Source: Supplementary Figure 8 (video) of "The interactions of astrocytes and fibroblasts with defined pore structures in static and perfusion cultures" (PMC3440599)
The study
The authors culture rat cortical astrocytes (from 1-day-old Sprague Dawley rats, mainly type 1) or human hTERT fibroblasts on thin porous membranes in small Petri-dish bioreactors, and film how the cells interact with pores of defined size, to inform scaffold design.

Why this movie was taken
It shows astrocytes on a transparent, collagen-coated PDMS membrane, about 100 µm thick, without medium flow. The membrane is tilted in the medium (static culture module II), so the round pore is seen obliquely, with its inner wall. Cells were seeded on one side only. Single panel, greyscale, no fluorescent marker; 32x magnification, one image per 5 min, 190 frames (about 16 h). Culture age at the start, pore diameter and scale are not given.

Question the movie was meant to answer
How do astrocytes behave at the pore and its inner wall, and do they move between the two sides of the membrane through it?

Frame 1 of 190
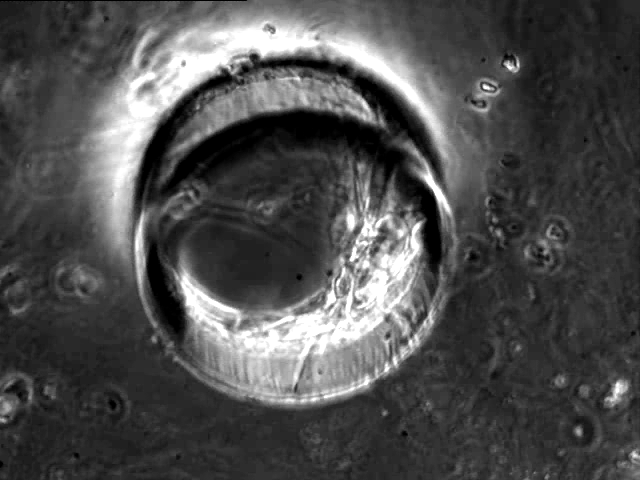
Cultured cortical astrocytes are adherent, contractile cells: they grip collagen through integrins, extend by actin-driven protrusion, and pull on the substrate and each other with actomyosin. Here they face a hole in their substrate, a pore through a collagen-coated PDMS membrane about 100 µm thick. The pore's inner wall is the only solid path between the seeded and unseeded sides, so cells could crawl along it, span the gap by holding on to one another, or stop at the rim. Without flow, any displacement should come mainly from the cells' own traction.

The astrocytes have already colonised the pore. A dense, tangled mass of cells and processes occupies one side of it and continues as a band along the adjoining wall, while one slender process lies across the otherwise barer wall toward the rim. Straight strands fan from the mass toward the opposite edge, and a thin veil with a few cell bodies seems to span part of the opening, leaving a smooth, rounded gap. Straight strands and a curved free edge suggest a tissue under tension, anchored at the wall, though one still image cannot prove it. Unlabelled optics show neither adhesions nor cytoskeleton, and the tilt makes depth uncertain, so whether cells have crossed remains open. On the surrounding membrane, scattered rounded bodies may be loosely attached or dying cells.

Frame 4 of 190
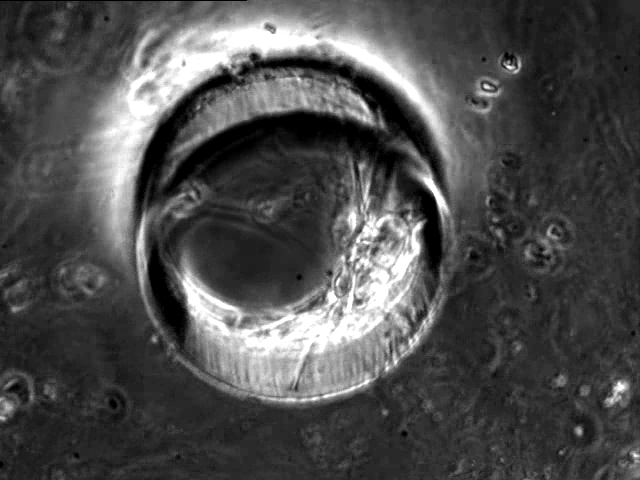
The astrocyte network holds its position over these 15 minutes, with no clear migration, detachment or change in the gap. The straight strands keep their anchor points and the veil keeps its curved free edge. The slender process on the barer wall also neither extends nor retracts noticeably. That persistence supports an attached network rather than loose material drifting in still medium. It also fits actomyosin pull being roughly balanced by adhesion to the wall and between cells, although tension itself cannot be seen here.

Cell outlines inside the dense mass look rounder and more distinct now, but the rim changes in sharpness too, so a small focus shift explains this better than cells rounding up. In another culture study, sheets of astrocytes moved only about 5-8 µm per hour (PMC9818602), so this interval is too short to rule out slow remodelling or passage between the two sides.

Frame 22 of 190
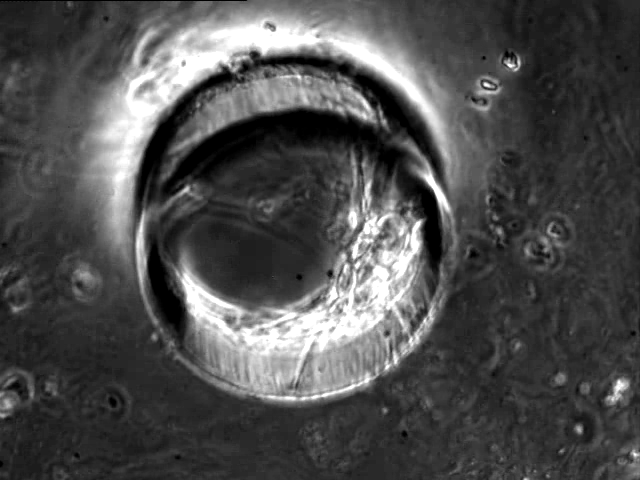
The astrocytes are now remodelling the network locally while its overall span holds. Over these 90 minutes the cell at the veil's anchorage, opposite the dense mass, changes from a bulky, folded body into a slimmer wedge, mostly within the first 45 minutes, and then stays that way. That fits a cell spreading or being drawn out along the line of pull, though it could also have turned or shifted in depth. The strands fanning from the mass change their spacing and angles, and the cell at their base becomes less smoothly outlined, as if processes were being re-gripped and re-tensioned.

The veil's central cell body and curved free edge barely move, so these adjustments have not closed the gap; probably pull and adhesion still balance across it. The slender wall process also stays put, while another thin strand becomes clearer on the wall beside the mass, possibly a new protrusion. No cell visibly passes between sides.

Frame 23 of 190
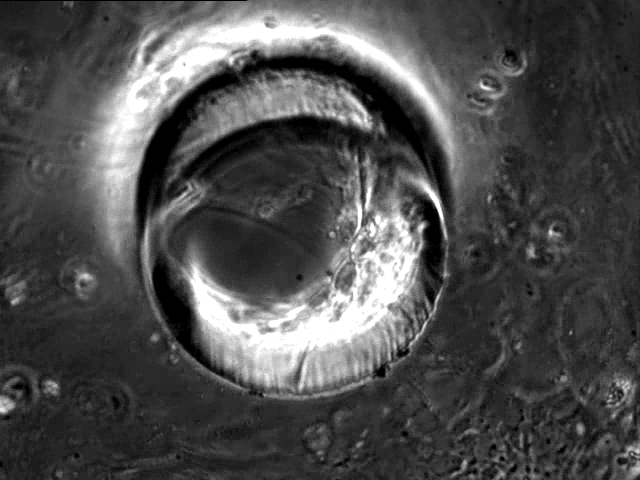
The astrocyte network probably changed little in these 5 minutes. Nearly everything, including the bare membrane and scattered debris, changes sharpness at once, so the focal plane has shifted, and differences in cell shape or gap outline cannot be read as movement. The same wall anchorage, central cell bodies and dense mass persist, as expected of an attached sheet.

The new plane clarifies how the cells are joined. The veil's free edge runs as one smooth arc from the wedge-shaped anchoring cell toward the mass, and the strands converge on cells at the mass's border. This fits a continuous sheet pulled between adhesion sites, with actomyosin probably holding the edge taut. On the surrounding membrane, faint flat outlines now suggest spread astrocytes alongside the rounded bodies.

The extra wall strand I suggested as a new protrusion is no longer distinct, so it may only have been focus-dependent. No passage between sides is visible.

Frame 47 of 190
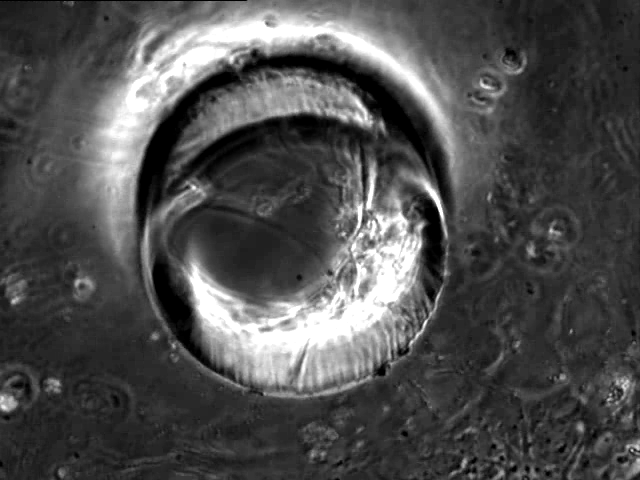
The astrocytes keep their grip along one border of the network while a cell beside it tightens up. Over these two hours the two main strands, which end separately at the edge of the dense mass, keep their footholds and spacing; they lean together toward the wall by less than half a strand's width. The strand nearer the wall gains contrast along its upper stretch without widening, probably because it thickens in depth. On the veil side of their base, a bright granule moves in from the veil to the border of a granular cell, mostly between 20 and 50 minutes, and that cell's outline becomes rounder and clearer. The cell is probably drawing in a process or loose material attached to it.

Along the mass's border the rounded cell outlines give way to more irregular, drawn-out ones. On the membrane outside the pore, a round granular body loosens into a wider, irregular patch in the second hour, toward a smaller granular neighbour. The veil's curved edge and its central cells barely move, so these local changes neither tear the sheet nor close the gap. No cell can be followed from one side of the membrane to the other.

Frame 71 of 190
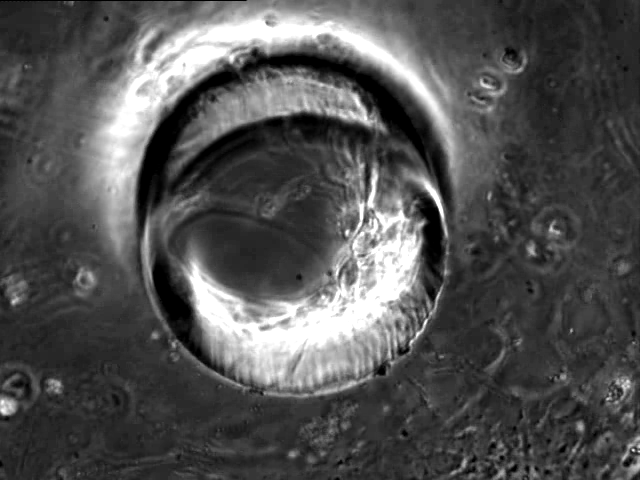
The cell at the veil's anchorage gives way, and the sheet it helps hold shifts with it. For about 45 minutes its compact, high-contrast wedge stays in place; over the next 45 minutes it fades into a faint, broader band lying nearer the gap. During that same time the veil's free edge beside it moves toward the gap by about 2% of the pore's width, then stops, while the pore rim stays still. Flattening alone would not move the edge, so the cell probably released or slid part of its grip on the wall, and the sheet settled where pull and adhesion balanced again. Complete loss of this anchorage is unlikely, because the sheet stays attached and the gap does not spring open.

Elsewhere the astrocytes make smaller adjustments. The two main strands stay anchored, while cell contours at their base become rounder, suggesting local re-gripping. The slender wall process thins, perhaps by retracting or flattening. On the membrane just outside the pore, two granular bodies draw together and join, mostly within the first 40 minutes, into one elongated patch. The gap stays open, and no passage between sides can be followed.

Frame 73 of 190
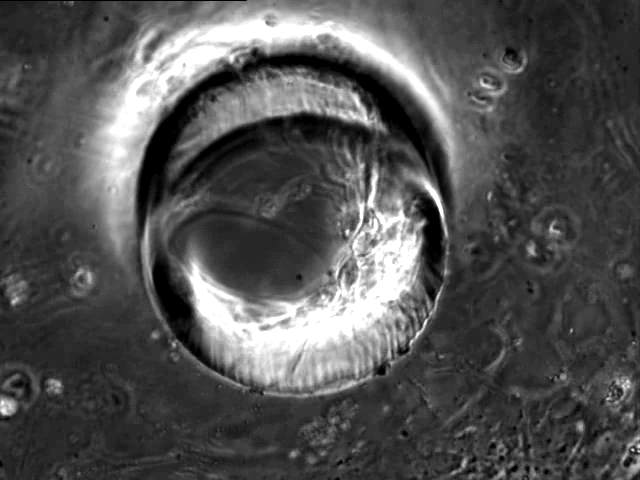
The astrocyte network holds its shape over these 10 minutes. The flattened anchorage remains a faint band, and the veil's free edge stays where it settled after shifting toward the gap, with no further slip or widening. This supports the reading that the sheet has reached a new balance and is still held at that side, through the thinned cell or its neighbours. The main strands also keep their footholds at the border of the mass.

On the membrane beside the pore, one rounded body shifts very slightly away from the rim and its outline changes, while its neighbours stay put. It could be a loosely attached cell rocking, or a body carried by a flat cell beneath it. The movement is too small to call directed migration, and no astrocyte visibly enters the pore or passes between sides.

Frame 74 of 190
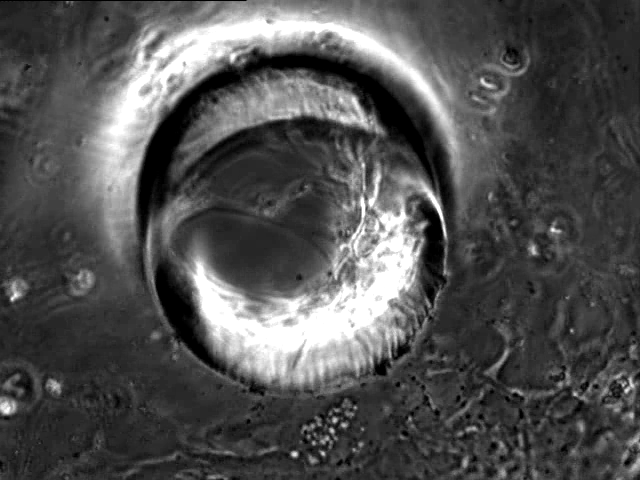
The astrocytes probably did little in these 5 minutes. Sharpness changes at once across the pore, the surrounding membrane and the debris, so the focal plane has moved, and the altered cell outlines cannot be read as motion. The veil's free edge and the pair of cell bodies above it persist, so the suspended sheet is still holding.

The new plane shows more of how the cells are organised. One main strand can be followed as a continuous process that forks around a rounded contour at the border of the mass, which fits pull being shared among several cells there. On the membrane beside the pore, flat astrocytes with tapering, branched processes come into view, so this surface carries spread, adherent cells as well as rounded bodies.

The joined granular patch outside the rim resolves into a cluster of refractile granules, perhaps one or two vacuolated or dying cells. No passage between sides is visible.

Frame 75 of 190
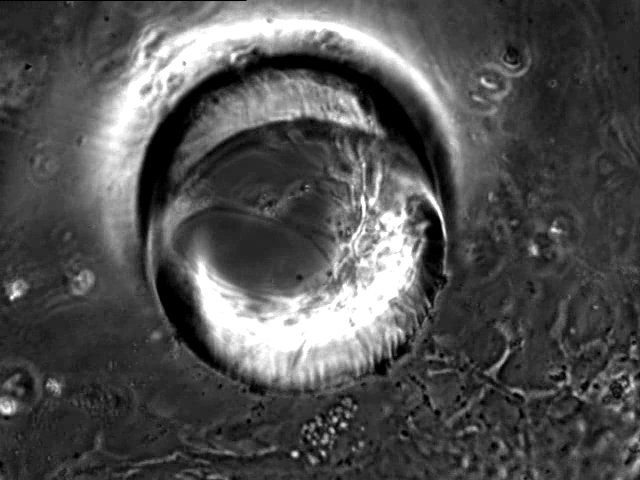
The astrocyte network shows no clear movement in these 5 minutes; the focus has shifted a little further, sharpening cells inside and outside the pore together. The veil's free edge keeps its arc and the forked strand keeps the same branches and footholds in the new plane, which supports reading it as a real process sharing pull among several cells.

The sharper view adds some structure. Fine lines run through the veil beside its free edge toward the border of the mass, probably tension folds or thin processes aligned with the pull, though actin bundles cannot be identified without a label. The veil's central cell bodies contain small refractile granules, perhaps vesicles or vacuoles. On the membrane beside the pore, the spread astrocytes' branched processes appear to meet those of neighbours, suggesting that they form a connected network there too. No cell visibly passes between sides.

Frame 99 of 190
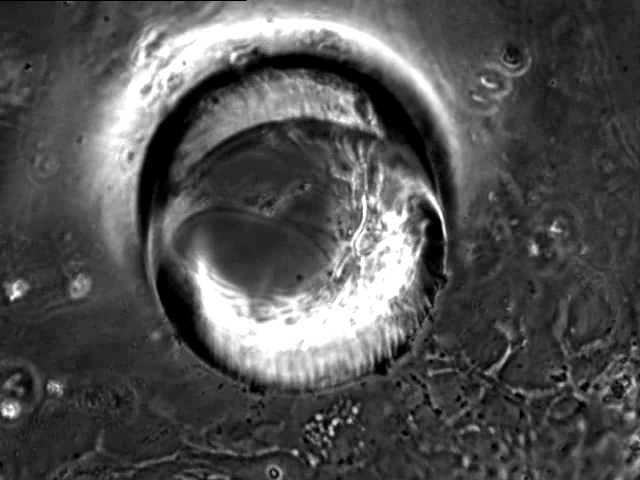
The astrocytes keep the suspended sheet stable while remodelling at its attachments. Over these two hours the veil's free edge holds its arc and the forked strand keeps its branches and footholds. Beside the strand's base, a short process becomes more distinct and elongated, gradually, along the border where the veil meets the mass. It probably reflects a cell extending or being drawn out along the line of pull, although a change in its thickness or depth could look similar. On the barer wall, the slender process that reached toward the rim fades until it can no longer be told from the wall, mostly within the first 80 minutes; it has probably retracted or flattened.

On the inner wall near the opposite end of the strands, a dark, rounded contour emerges in the second half of the interval. An astrocyte may be moving or thickening along the wall there, but its origin cannot be traced, so it does not demonstrate passage between sides.

Outside the rim, the granular cluster loosens into separate, still refractile granules, which fits a vacuolated or dying cell coming apart. The neighbouring spread astrocytes keep their branched contacts.

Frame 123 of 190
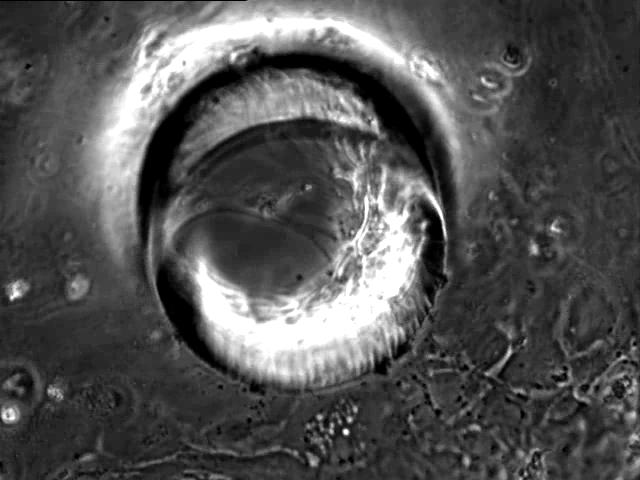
The astrocytes keep the veil suspended while reorganising its attachments. Over these two hours both main strands shift slightly toward the wall, by about half a strand's width. The upper stretch of the first one dims while its lower stretch keeps its width, and the parallel strand nearer the wall becomes clearer, its base merging into a finer meshwork. Load may be shifting between processes, though a change in depth could also alter their contrast. At the opposite anchorage, the cell loses contrast in a single 5-minute step about 20 minutes before the end, and the veil's free edge beside it steps very slightly toward the gap, probably a small slip of its grip. In the veil, the small neighbour of the central cell brightens.

The dark contour on the inner wall grows briefly and then shrinks, mostly by the end of the first hour, so my suggestion of a cell advancing there is weakened; it may have flattened or been a transient protrusion.

A refractile body enters view on the membrane after about 40 minutes and travels to the pore's outer rim in two runs separated by a 20-minute pause, then on along the rim. It comes from the surrounding membrane, not out of the pore. It may be a loosely held, rounded cell sliding on the tilted surface, or a motile microglial cell, a common contaminant of astrocyte cultures (PMC3419615). No passage between sides is visible.

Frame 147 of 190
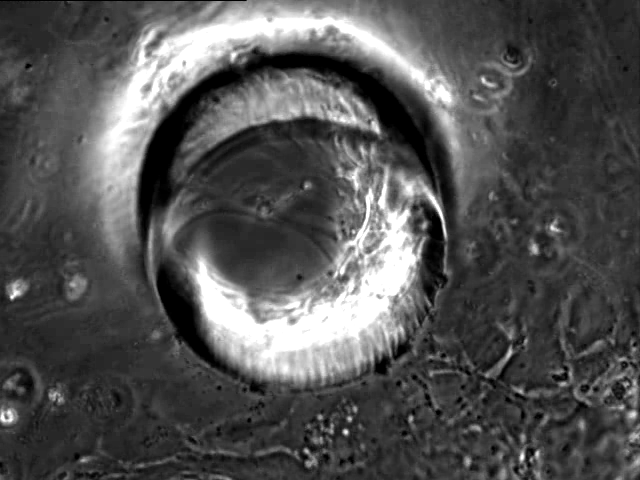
The astrocytes are mostly holding the suspended sheet in place, with small adjustments where it is anchored. Over these two hours the veil's free edge keeps its arc and both main strands keep their footholds while leaning a little further toward the wall. Their lower stretches become broader and brighter, and the parallel strand nearer the wall lengthens, while the thin upper stretch of the first continues to fade. This modestly supports load being gathered onto the thicker processes, though a change in thickness or depth could also alter their contrast. In the veil, the central cell's small neighbour rounds up from a pair of granules into one compact, strongly refractile body, perhaps a shrinking cell or a detached fragment. The line joining the two becomes finer and sharper, probably a thin process drawn taut.

The refractile body on the outer rim stays almost still for most of the interval, then moves along the edge within the last 20 minutes. Such a sudden step fits a loosely held cell slipping on the tilted surface, though stop-and-go crawling is also possible. The granular cluster outside the pore begins to lose refractility, consistent with breakdown. No passage between sides is visible.

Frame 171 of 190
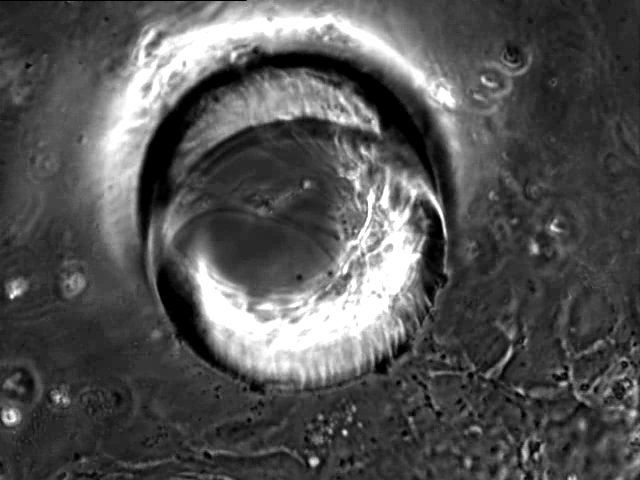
The astrocytes keep the sheet suspended while its central cell and the border of the dense mass change. Over these two hours the granules of the veil's central cell shift slightly toward the anchorage, away from the small refractile neighbour, and in roughly the last half hour the link between the two broadens and looks more granular. The cell is probably being pulled between its attachments, or moving vesicles into the process. The link therefore varies rather than steadily tightening.

Along the mass's border with the open gap, a short bright bar appears about 30 to 60 minutes into the interval and stays, perhaps a process thickening or turning along the edge. The main strand keeps its footholds, but its base merges into a clearer mesh of cell borders and short processes. That fits continued sharing of attachments, although thickness changes could also reveal this mesh. The veil's free edge barely moves, so the sheet neither recoils nor closes the gap.

Outside the pore, the granular cluster fades further and an irregular body beside it becomes compact and refractile, perhaps a remnant of the degenerating cell. No passage between sides is visible.

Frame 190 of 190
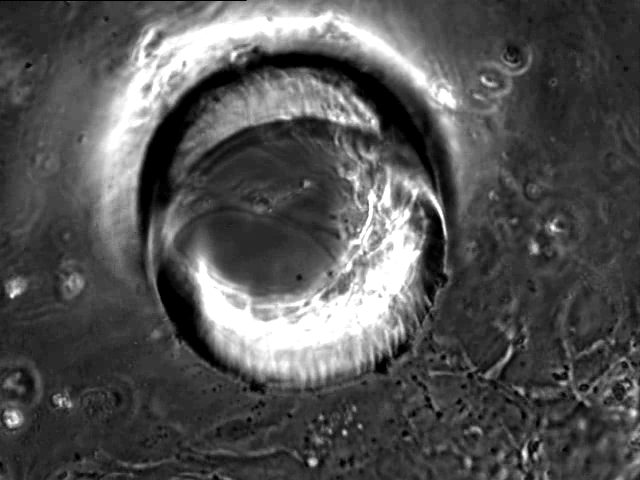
The astrocytes keep the sheet suspended to the end while reorganising the mass's border along the open gap. Over these 95 minutes the irregular, patchy contours there give way to a smoother, more continuous strand parallel to the opening, mostly in the first 50 minutes, and a small pocket outlined by thin processes becomes clearer at one end. Cells there are probably being drawn into line with the edge by actomyosin pull, although flattening on the wall could look similar.

In the veil, the central cell's granules shift slightly away from the gap and toward the anchorage, and its link to the small refractile neighbour becomes somewhat finer, so that link's broadening was probably temporary. The main strand and the free edge hold.

Across the 16 hours, the astrocytes maintain a bridge over part of the pore and remodel its attachments without closing the gap. They clearly occupy the inner wall, but no cell can be followed between sides; earlier crossing remains possible.

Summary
Astrocytes probably hold a suspended sheet by balancing actomyosin pull against adhesion to the pore wall and to one another. At the start, a dense mass already occupies part of the inner wall, and a thin veil with a curved free edge spans part of the opening. In the first 4 h the anchoring cell opposite the mass slims and a cell at the strands' base tightens, but the strands keep their footholds. Between about 4.6 and 5.3 h the anchoring cell fades and the free edge beside it shifts toward the gap by about 2% of the pore's width, then settles: the clearest mechanical event in the movie. A slender wall process disappears by about 7.5 h. From about 6 h to the end, both main strands drift toward the wall; their lower stretches brighten while the upper stretch of one fades. At about 10 h the anchorage slips slightly again. By 12 h the central cell's small neighbour has rounded into a refractile body. By 15.75 h, the mass's border forms a smoother strand along the gap. The sheet therefore persists while its attachments change, and the gap stays open.

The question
The movie answers the question partly. Astrocytes occupy the inner wall, join into strands and a veil across part of the pore, and remodel those attachments without closing the opening; frames 1, 56, 65, 123 and 190 show this. They are much less mobile here than in the paper's flat static-culture movie, where cells bridging a pore are drawn to its side over about 25 h. Whether they move between sides remains unanswered. No cell can be followed from one face to the other, the colonisation precedes frame 1, and the tilted, unlabelled view leaves depth uncertain. Focus shifts at frames 23 and 74-76 also break the comparison. The dark wall contour near frame 99 was transient, and the body on the outer rim arrived across the surrounding membrane (frames 107 to 125), not through the pore. Earlier or unseen crossing is possible.

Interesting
1. The veil's free edge shifts when its anchoring cell gives way, then holds (frames 56 to 65, and a smaller step at frame 120). The astrocytes may keep a mechanical balance that does not close the gap; keratinocyte sheets likewise failed to close non-adhesive gaps 200 µm across (PMC4309897), though this pore's size is unknown. Deposited matrix may also support the edge. I am confident of the shift and of the later stability, but only moderately of tension. Laser cutting, myosin inhibition with blebbistatin, and actin and fibronectin labelling would separate these.

2. Both main strands drift together toward the wall, by about 3% of the pore's width, and their lower stretches brighten as the upper part of one fades (frames 76 to 190). The mass may be pulling them outward and gathering load onto the thicker parts, although depth could change contrast. I am confident of the drift; confidence in load sharing is low. Live actin and adhesion labels with confocal stacks, followed by cutting one strand, would test it.

3. Two granular bodies outside the pore join (frames 47 to 55), and the cluster loosens into granules and fades from about frame 111, beside spread astrocytes. It may be one or two degenerating cells, possibly cleared by neighbours. I am sure of the joining and fading, but unsure of death and have no direct evidence of engulfment. Annexin V, propidium iodide and a pH-sensitive phagocytosis dye would test this.

